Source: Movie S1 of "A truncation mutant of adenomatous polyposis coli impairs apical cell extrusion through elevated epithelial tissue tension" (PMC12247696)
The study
The authors use CRISPR-Cas9 to alter APC in MCF10A cells, a human breast-derived epithelial line, and ask whether APC influences actomyosin contractility, tissue tension and the removal of dying cells from epithelia.

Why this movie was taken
It compares cell shape and behaviour on a soft substrate, a silicone (PDMS) layer of 10–20 kPa coated with basement membrane extract. Phase contrast, no fluorescent markers. Four panels: (a, top left) wild type; (b, top right) APCTrunc, cells expressing an N-terminal fragment of APC; (c, bottom left) APCTrunc treated with Y27632 (10 µM in the paper), an inhibitor of Rho kinase (ROCK), which promotes myosin contractility; (d, bottom right) APCTrunc cells after Y27632 is washed out. Each panel has its own clock (hr:min:sec), starting at 00:00:00; last printed times are 08:15 (a, b), 16:45 (c) and 12:50 (d), so the panels may not run in step. Scale bars 50 µm; panel d is at lower magnification.

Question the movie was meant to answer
How do the shape, spreading and arrangement of the cells change over time in each condition, and do the conditions differ?

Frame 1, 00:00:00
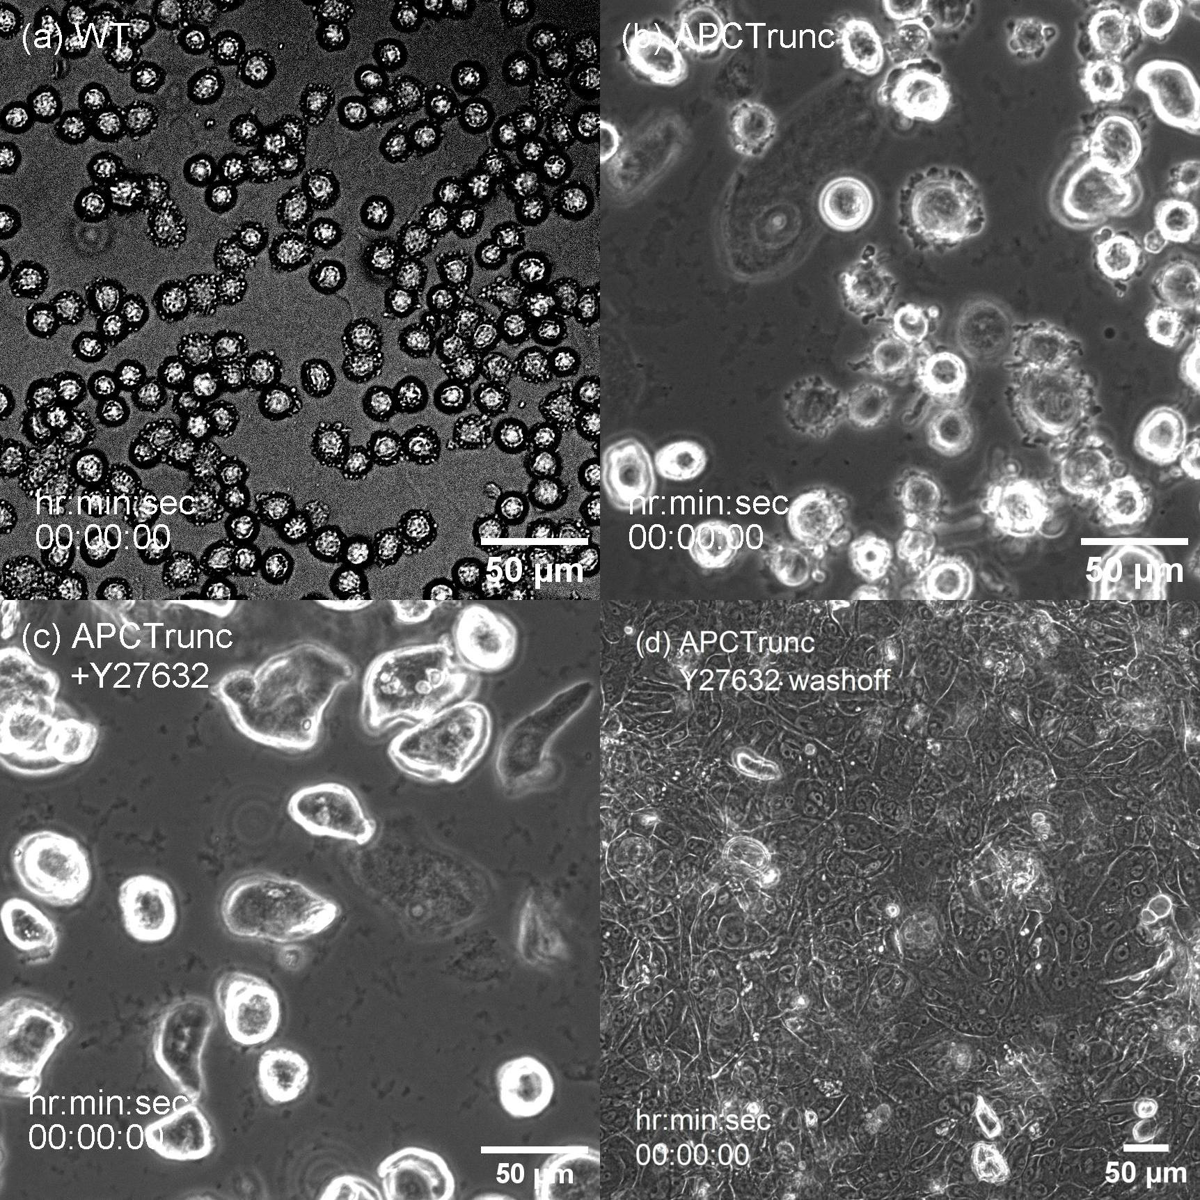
MCF10A cells normally attach to basement membrane through integrins, spread by pushing out actin-rich protrusions, and then join through cadherin junctions into a sheet. Rho kinase opposes or shapes this spreading by raising myosin II activity, which tightens the cortex and loads adhesions and junctions; a soft substrate resists that pull only weakly. Full-length APC binds microtubules and β-catenin and can promote actin assembly. An N-terminal fragment lacks the C-terminal microtubule- and actin-binding regions, so the experiment asks whether cells carrying it balance contraction against adhesion differently, and whether ROCK inhibition alters that balance reversibly.

Wild-type cells are still round, about 15 µm across and singly or loosely clustered, many with finely beaded edges, as expected soon after seeding. Most APCTrunc cells are also round and thick, hence their strong phase halos, but many carry knobbly margins that could be blebs or early ruffles, and a few have flattened into broad, thin cells. With Y27632, several cells are already angular or tapered with smoother edges, consistent with a relaxed cortex, though others remain round. The washout culture starts as a dense layer of flat, elongated cells with scattered rounded ones, so it probably had much longer to grow and tests whether returning contractility disrupts an established sheet.

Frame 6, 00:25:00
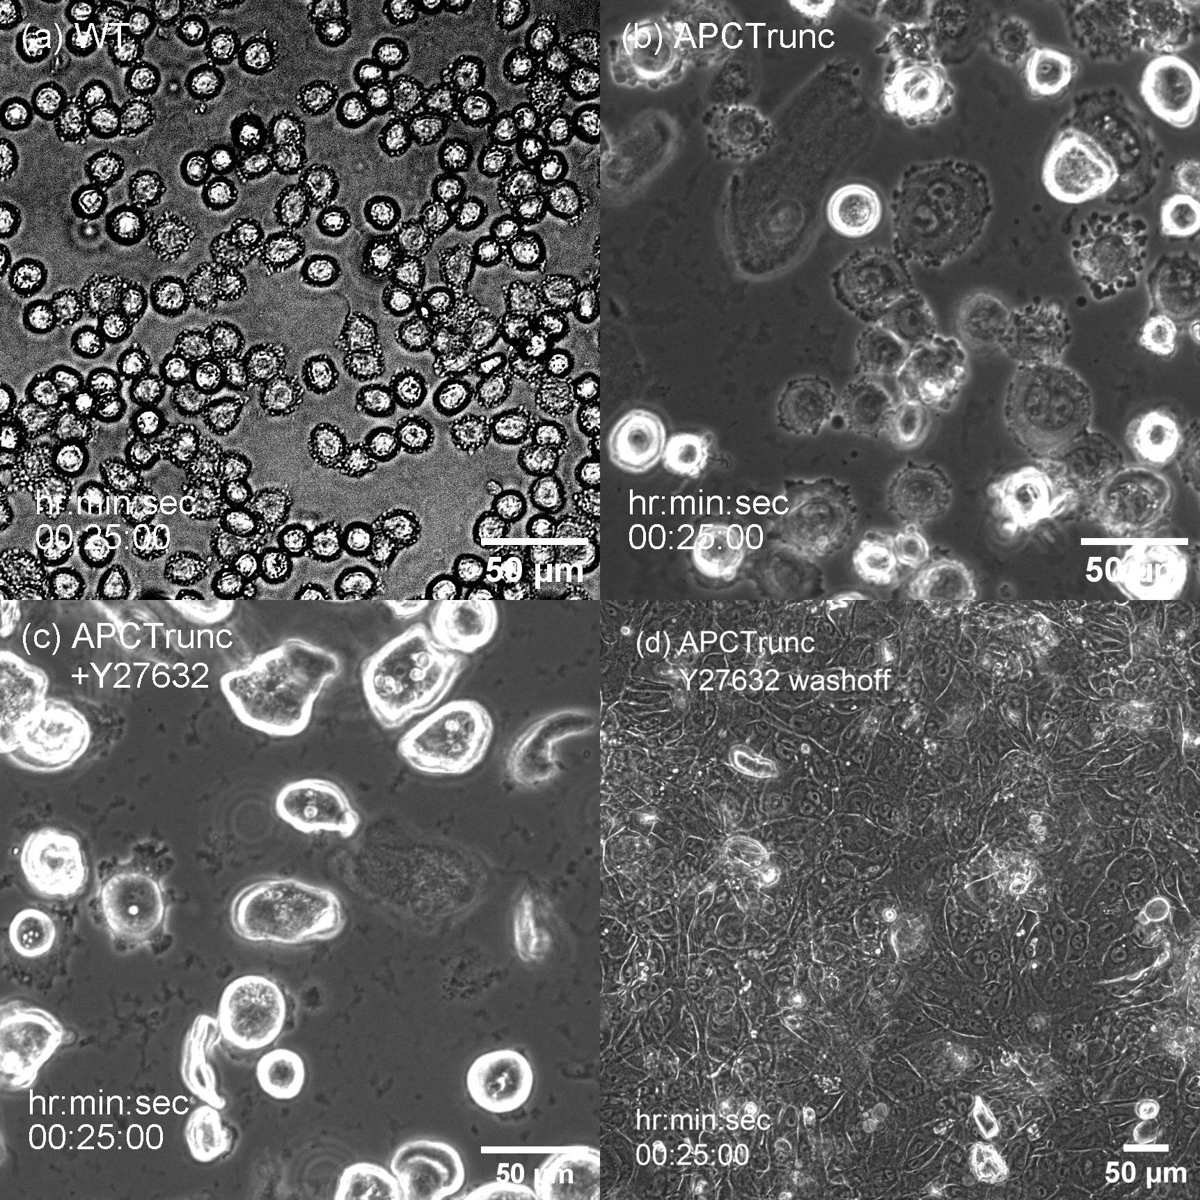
APCTrunc cells are now spreading, so losing the C-terminal part of APC does not prevent attachment or flattening on this soft matrix. Several thick, haloed cells thin within 10-15 minutes into broad discs with visible nuclei. They spread roughly evenly in all directions, as expected when integrins engage before a cell has polarised. The knobs persist around the advancing edges, which ties them to spreading, though phase contrast cannot separate blebs from small ruffles. Neighbours also come into contact as short chains, but whether cadherin junctions have formed is not visible. Other cells stay round, so attachment is unsynchronised.

Wild-type cells spread more modestly, a few becoming larger or angular. With Y27632, one round cell puts out a thin, lobed skirt, but several tapered cells round up or curl into narrow bands. This weakens my earlier reading of their angular shapes as cortical relaxation; they may be poorly attached cells still settling after detachment. The washout layer stays intact, with no visible contraction yet.

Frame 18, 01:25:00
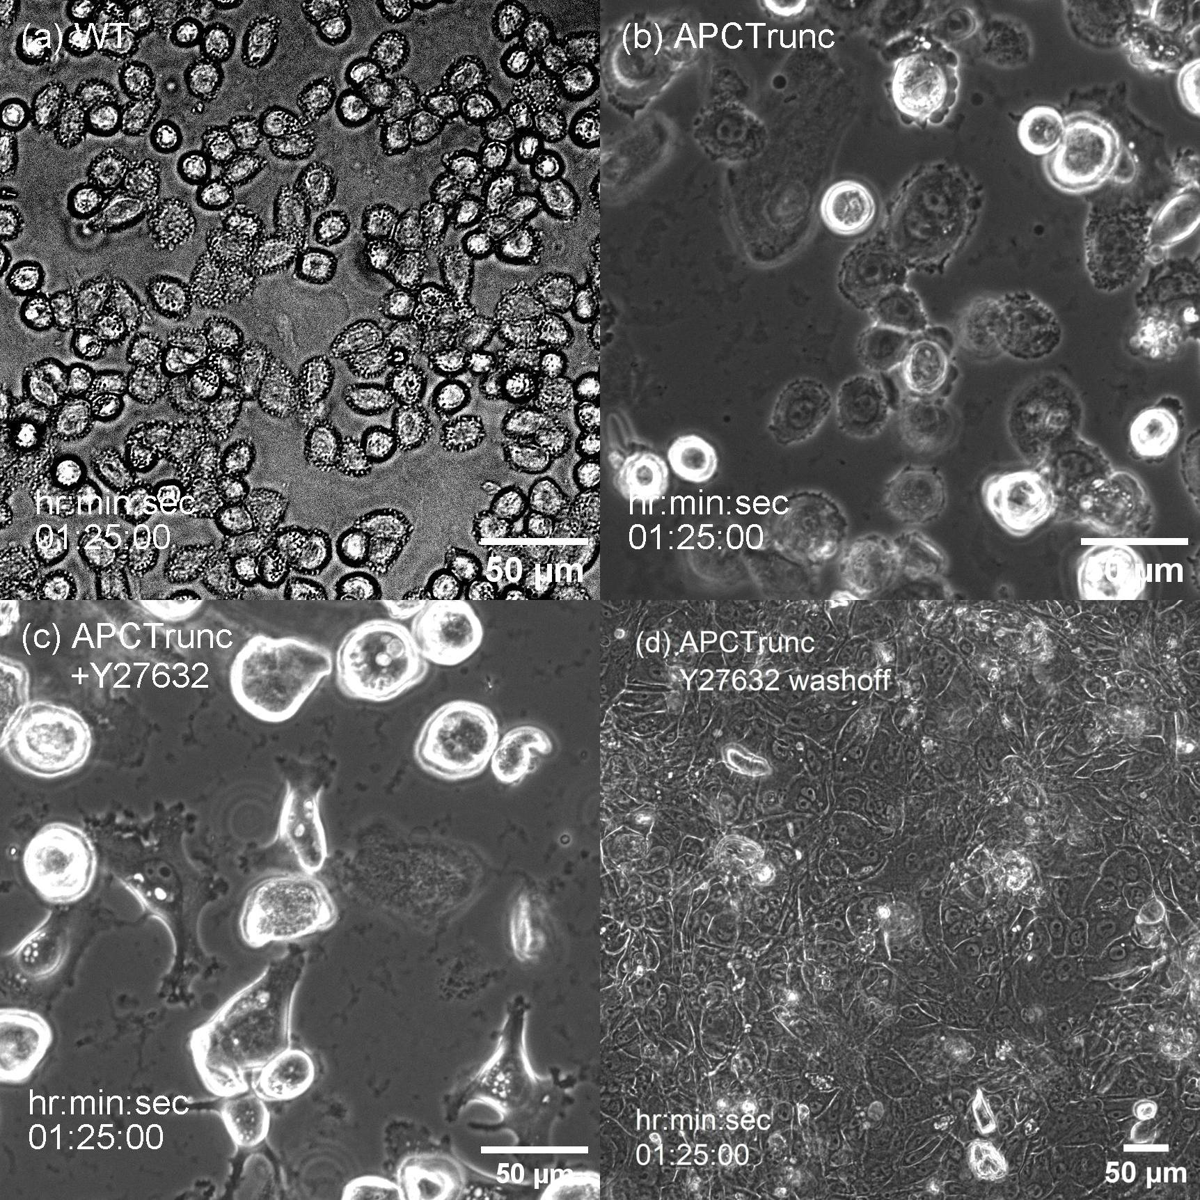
With ROCK inhibited, APCTrunc cells now spread through several separate protrusions instead of as an even disc. The cell with the lobed skirt flattens by about 00:45, then becomes a branched cell with concave sides and arms ending in knobbly fans. At least five others follow: a round cell turns triangular by 00:45-00:55 and then extends a long arm, a tapered cell grows a fan from one end, two lower neighbours send out one broad and several thin arms, and a small cell beside the branched one spreads a thin sheet toward it. Probably Rac-driven actin assembly continues while weakened myosin contractility no longer coordinates the edges around the cell. The concave sides imply some tension remains. Because blebbing usually needs ROCK, the knobs on these tips are more likely small ruffles. Many treated cells are still round, so attachment remains unsynchronised.

Untreated APCTrunc cells largely keep compact, rounded outlines, in pairs and chains, as a few more flatten. Wild-type cells gradually become larger and oval, with closer contacts but open gaps. The washout layer still shows no clear contraction.

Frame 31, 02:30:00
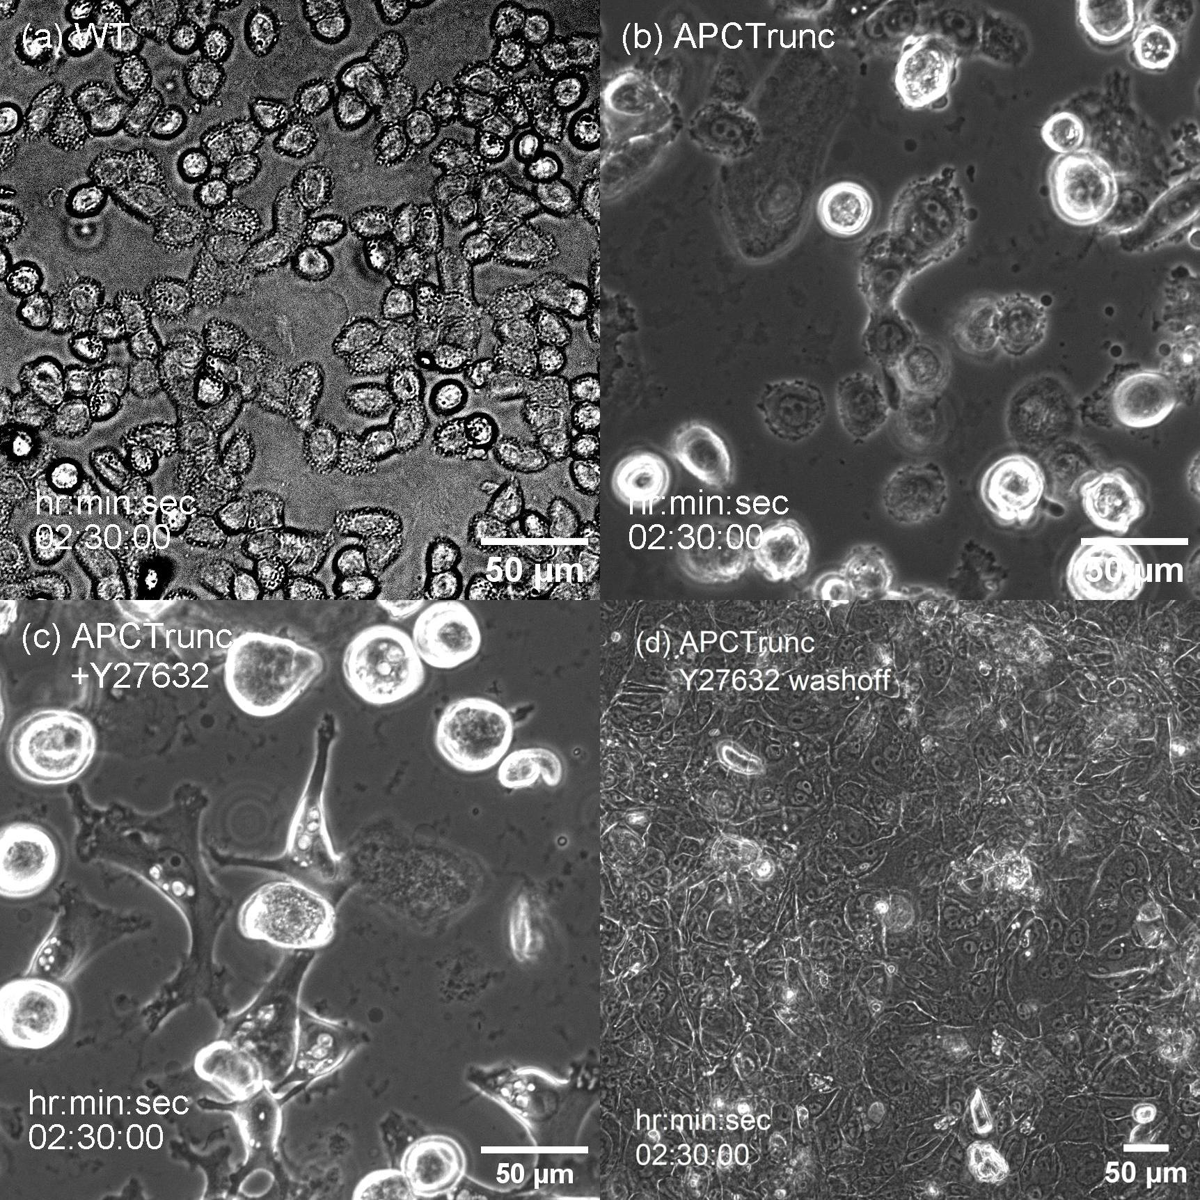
With ROCK inhibited, APCTrunc cells keep extending and remodelling narrow arms around small bodies. The tapered cell that grew a fan draws this into a long, thin process and by about 01:50 adds a second arm at right angles. A small round cell beside its larger neighbour flattens within roughly 20 minutes into an angular, ruffled sheet. Yet one long arm thins and disappears between about 02:00 and 02:10 as that cell widens sideways, so some retraction survives, probably through residual myosin activity or adhesion loss.

Untreated APCTrunc cells behave differently: a broad disc narrows and joins its neighbour along a smooth, concave outer edge, suggesting tension carried across their contact. A few flattened cells nearby become thick and rounded again, so spreading is reversible; contraction, weak adhesion or entry into mitosis could each explain this.

Wild-type cells slowly gather into closer strands with open gaps between them. The washout layer shows no clear contraction.

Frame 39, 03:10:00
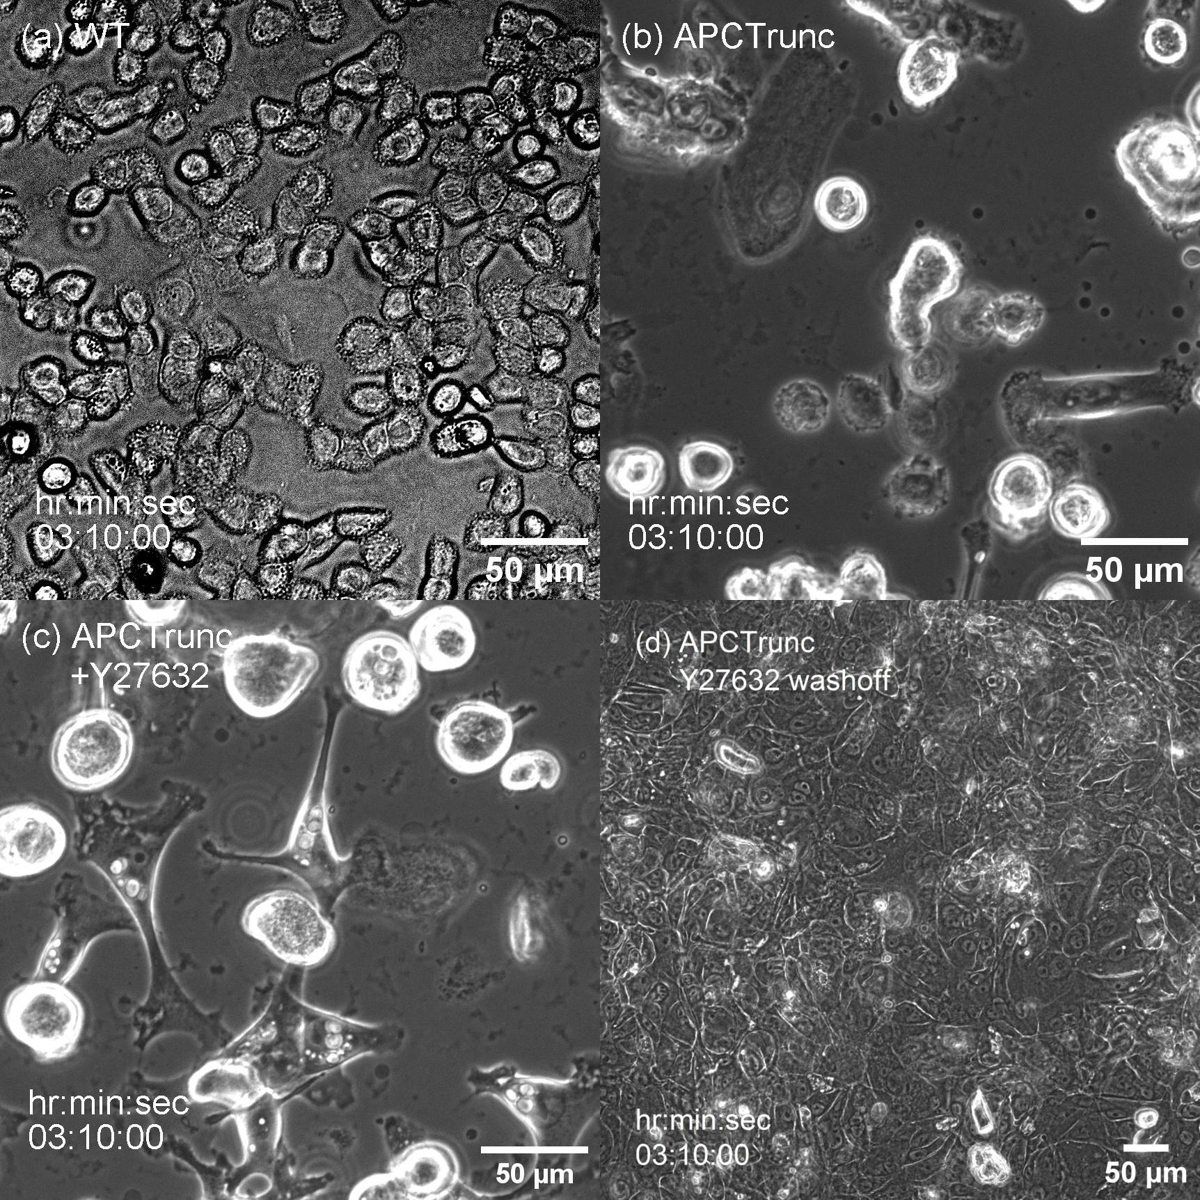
Untreated APCTrunc cells are now pulling together into compact groups, the clearest sign so far of collective contraction. The joined pair loses its knobbly, spread margin from about 02:45 and by 03:05-03:10 has become a short, thick body with a smooth, bright-haloed outline. Since attached cells shorten and thicken together, mitotic rounding is an unlikely explanation. Probably actomyosin tension passes through their contacts and outpulls adhesion to the soft matrix, though weakening adhesion alone could contribute. A cluster near the large flat cell also thickens, while that flat cell stays spread.

Another untreated cell does the opposite: a thick oval stretches within about 20 minutes into a long, straight-sided bar between two ruffled ends, one reaching a flat neighbour. So two-ended spreading is not unique to ROCK inhibition, as I had implied.

With Y27632, cells keep their concave sides and long arms without compacting; the branched cell's middle narrows. Wild-type strands and the washout layer barely change.

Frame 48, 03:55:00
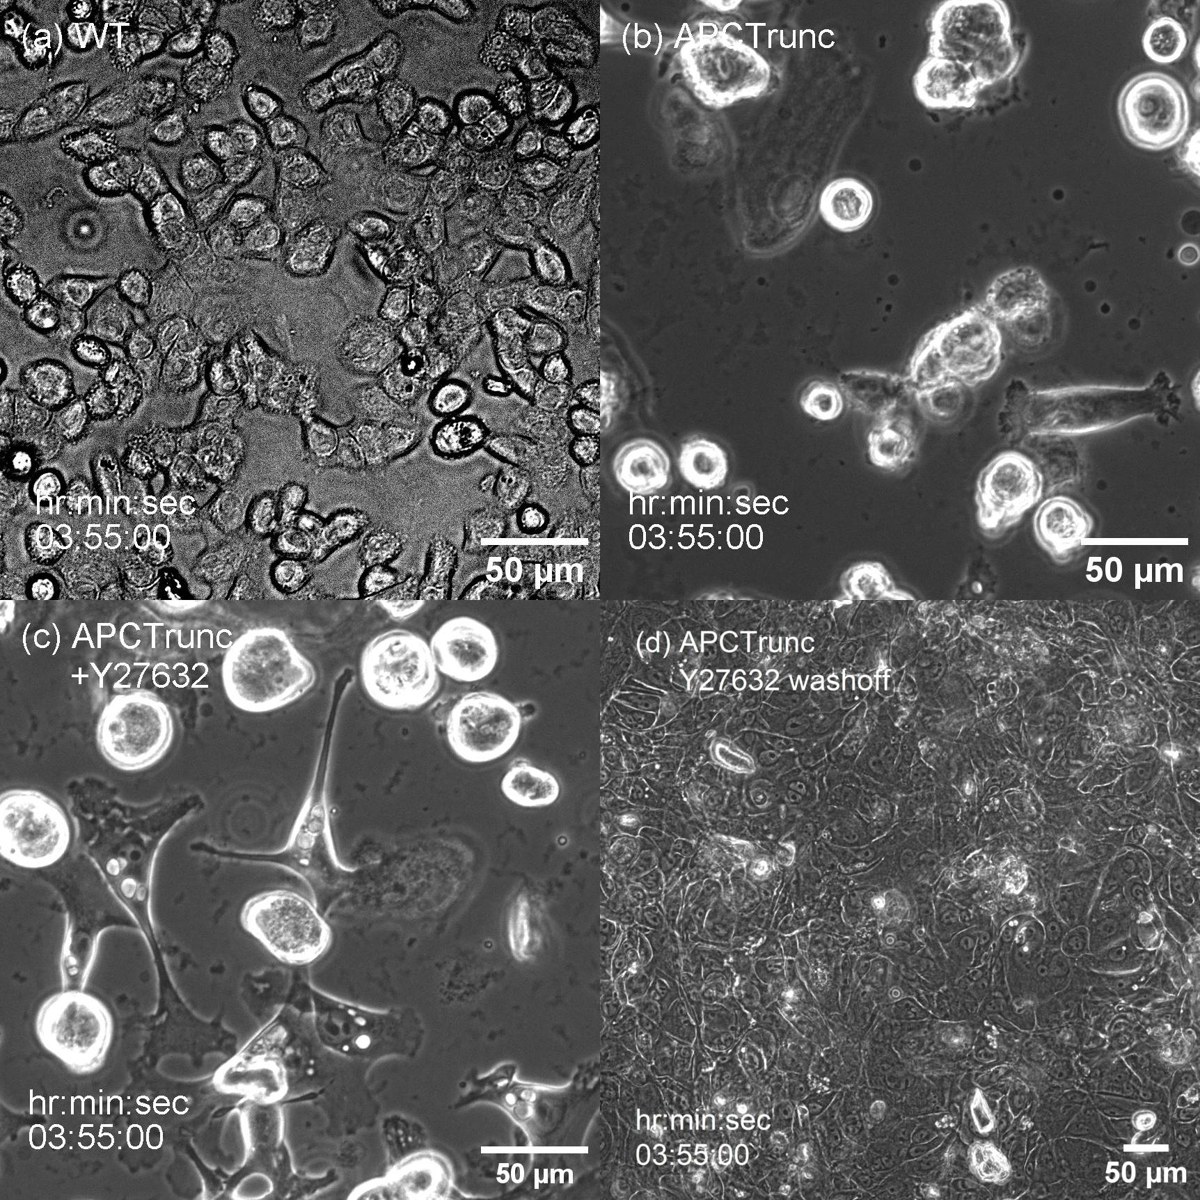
Untreated APCTrunc cells now contract across several groups at once, undoing much of their earlier spreading. Around the compact pair, two small, flat neighbours turn thick and bright: the outer one narrows by about 03:40, and the one below pulls inward and rounds between 03:30 and 03:50. An intervening cell is drawn into a tapered shape, as if under tension, while the pair thickens into an irregular mass against its neighbours. Near the large flat cell, a broad, ruffled cluster also shrinks to a thick body, exposing a thin cell beside it. So many cells retracting together makes mitosis an unlikely general cause. Actomyosin is probably outpulling weak adhesions, but the outer small cell rounds nearly in place, so individual detachment contributes too. The large flat cell and the two-ended bar stay spread.

With Y27632, the arms and concave edges persist, and one lower cell extends a broader, thinner sheet. Wild-type cells keep rearranging into flatter strands without such compaction. The washout layer shows no clear contraction.

